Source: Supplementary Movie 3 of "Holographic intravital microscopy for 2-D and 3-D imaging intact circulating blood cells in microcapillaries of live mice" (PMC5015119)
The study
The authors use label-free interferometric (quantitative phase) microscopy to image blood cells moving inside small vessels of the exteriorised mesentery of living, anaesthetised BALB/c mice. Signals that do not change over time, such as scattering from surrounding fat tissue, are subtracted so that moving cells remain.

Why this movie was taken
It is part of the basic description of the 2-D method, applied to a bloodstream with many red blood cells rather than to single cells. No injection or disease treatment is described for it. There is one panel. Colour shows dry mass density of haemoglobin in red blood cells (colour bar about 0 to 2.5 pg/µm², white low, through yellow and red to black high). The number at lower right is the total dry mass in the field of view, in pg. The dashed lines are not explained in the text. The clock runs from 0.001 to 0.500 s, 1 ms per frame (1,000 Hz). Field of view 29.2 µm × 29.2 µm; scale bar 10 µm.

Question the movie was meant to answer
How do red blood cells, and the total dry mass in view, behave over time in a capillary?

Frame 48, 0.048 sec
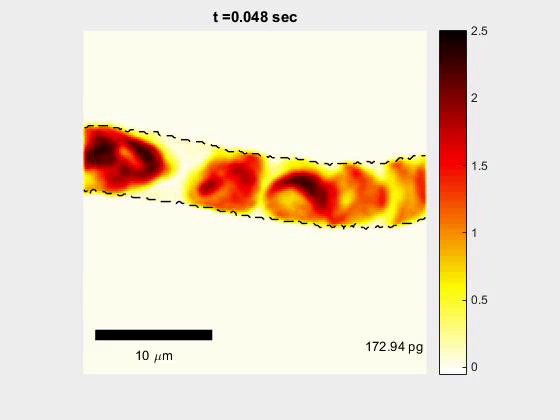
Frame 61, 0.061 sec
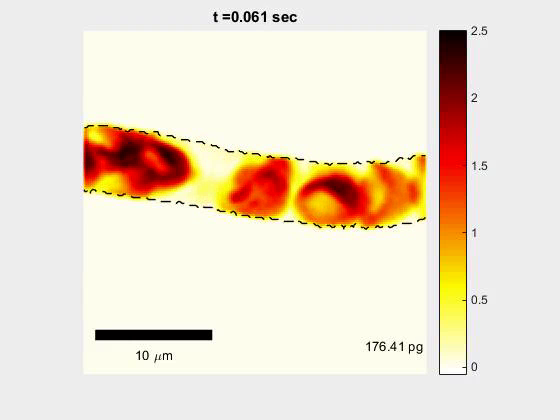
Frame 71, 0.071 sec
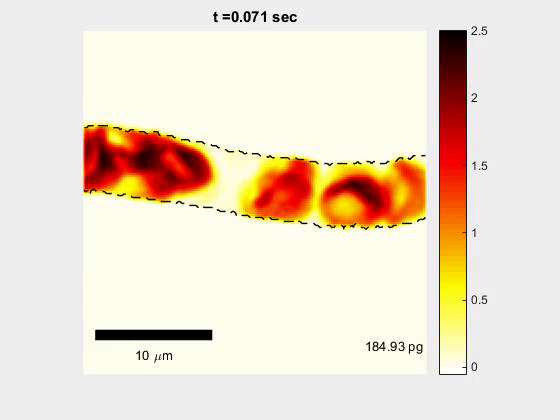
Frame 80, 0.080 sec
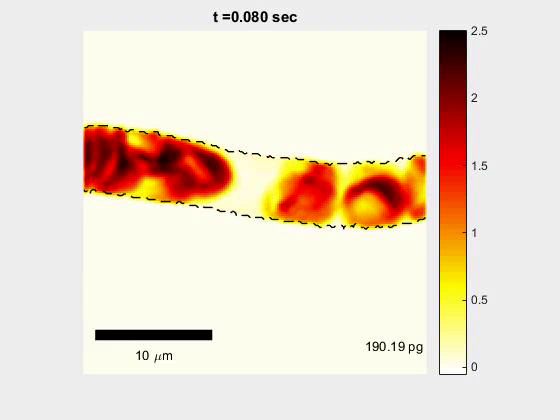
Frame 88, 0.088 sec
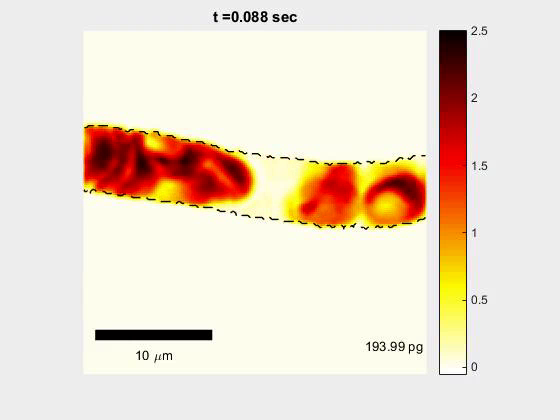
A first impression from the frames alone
Cells nearer the exit may always run faster, which would explain the train lag, stretching and gap opening with one cause. The notes explain each lag separately (drag on dense bodies, a small disc in fast plasma, sliding cells). Taken together, the slower object is nearly always the one further upstream, whatever its density. The dense nose lags the folded cell until about 0.080 s, then matches it once it is further in. The packed group's tail lags its nose. The pale cap lags the cells ahead at 0.160 s, although it is thin. The train nose lags the lone disc, then the gap stops growing. The last train loosens and its nose outruns its rear. Gaps tend to stop widening once the follower reaches mid-segment. The inference is a fixed 10 to 15% speed gradient along the vessel, from a slight narrowing in width or depth, or from the upstream part tilting out of plane. If true, several apparent cell-cell or drag effects are really vessel geometry.

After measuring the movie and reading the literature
Capillary narrowing speeds blood cells, but not every gap
In one mouse capillary all moving blood sped up by about 14% after passing a slightly narrower stretch, which stretches trains and gaps a little, but one pale lone cell ran about 5-9% faster than its place in the vessel predicts and the gap behind it opened far more than vessel shape can explain.

Depth and tilt of this vessel cannot be measured from the movie, and the finding's own refutation criterion was partly met, so the idea of a single cause is not kept.

Red cells in a capillary move almost as a plug and should speed up wherever the tube narrows. The first reader suspected that this alone explains why followers lag, trains stretch and gaps open.

The positional part is real. Speed separates into a shared time course and a fixed profile. Material beyond 12 µm runs 13.7% faster than in the first 6 µm (11.6-15.5%), in 13 of 13 time blocks and at every density. Synthetic uniform flow gave a flat profile. It is a step between 5 and 12 µm; exit and middle hardly differ. Of 63 material parcels, 61 stay within 4% of this description.

Narrowing is the likeliest cause. Width falls about 7% over the same stretch, and speed follows width to the power -1.99 up to 15 µm. Haemoglobin per length mirrors speed within about 2.5%, which confirms the profile but not its cause. In Movie 2 (1 of 2 movies opened), speed also peaks at the narrowest point, though with a shallower slope of -1.1 to -1.5, and its single-cell traces are noisy. Against: beyond 17 µm width recovers but speed does not, so over the whole vessel the correlation is only -0.77 in 7 independent windows. A shallower lumen or tilt there is untested.

Geometry is not the only cause. None of 5 gaps followed the positional prediction: the gap behind the lone pale disc grew from 1.2 to 3.0 µm where position allows 1.4; the last large gap is about half geometry; the disc caught the cap ahead although position predicts separation. The disc, one object, runs 6-9% fast by tracking and 5-8% by its edges. Material-locked differences hold 29% of the residual variance against 3% by chance. Paler parcels tend to be faster (r = -0.56, also without the disc), but only 2 of 16 pale parcels exceed 4%, both in the disc. That slip is seen; its cause, perhaps a thicker plasma sleeve or central position, is not tested.

The source paper reports neither effect: it uses one mean speed and one radius per vessel (Figs 1-4). Simulated cells speed up in narrow sections (PMC5260140), and slip in plug flow is known (PMC4641192). This is ordinary physics seen in vivo, useful as a caution: correct for lumen shape before reading interaction from gaps, and expect a remainder. Limits: one vessel, half a second, one clear slipping cell.

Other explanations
1. Upstream part tilted out of plane (about 15% as main cause). For: it predicts the same slower projected speed and higher mass per length, and it could act past 17 µm. Against: tilt does not narrow the in-plane width, which changes by the needed amount up to 15 µm; Movie 2 speed falls again after its waist. Depth test unavailable.
2. Optical or mapping artefact (about 2%). Against: local magnification would raise width and speed together; the opposite is seen. Synthetic uniform motion is flat.
3. Acceleration in time mistaken for position (about 1%). Against: time is fitted per frame; 13 of 13 blocks show the step while flow speeds up or slows down.
4. Dense bodies lagging or light ones leading (about 2% as cause of the step, but real as a modifier). For: parcel excess speed falls with density, r = -0.56 over 63 parcels and still -0.56 without the disc; a pale stretch near the end runs +2 to +4%. Point by point it is weaker, r = -0.28, -2.6% per pg/µm². Against a simple rule: only 2 of 16 pale parcels exceed +4%, both in the disc. It cannot make the step, which is present at all densities.
5. Slip only, no geometry: rejected by 13 of 13 blocks.

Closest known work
PMC5260140 (opened in passages) is nearest: simulated red cells speed up through a stenosed or narrow capillary section and slow after it (its Figs 9 and 19). Same: speed set by local lumen. Differs: simulation. Left as new: an in-vivo case with haemoglobin per length as an internal check, and a bookkeeping of which gaps geometry does and does not explain.
PMC4641192 (opened in passages): plug flow; cell and plasma speeds differ according to the cell-wall gap. Same: a basis for slip of a loose cell. Differs: no tracking along a vessel.
PMC10994673 (opened in passages): cell shape and flow under confinement in uniform channels in vitro.
PMC10953087 (opened, no matching passage).
PMC6592569 (abstract only): cross-correlation velocity maps of retinal capillaries.
PMC5015119 is the source; it has no such analysis. Searches were limited to titles and abstracts of open papers.

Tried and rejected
Gradient along the whole vessel: rejected, it is a step then a plateau.
One cause for all gaps: rejected. Gaps compared with position-only prediction, 5 (one in material units only): (1) train nose to lone disc 1.19 to 3.0 µm, predicted 1.37 (threshold 0.6), or 0.22 to 2.5, predicted 0.24 (0.45): not geometry. (2) dense nose to folded cell: grew 1.9 to 3.3 units by 14.5 µm after removing position and time, then about 3.5 (one threshold, tracking failed): not geometry alone. (3) gap ahead of the last train 5.4 to 6.4 µm, predicted 5.9: about half geometry. (4) cap to disc: shrank, predicted slight growth: not geometry. (5) dense tail to next nose 0.98 to 1.35 at mid-vessel, predicted 1.09, then shrank near the exit: geometry is a minor part. So 0 of 5 follow position alone.
Two failed fits redone: width (redone) and Movie 2 speed (redone a check, whose single-cell peak-following was noisy: 7 of 10 cells were faster in the middle third than the first, 8 of 10 in the last third than the first, so it does not show the fall after the waist).

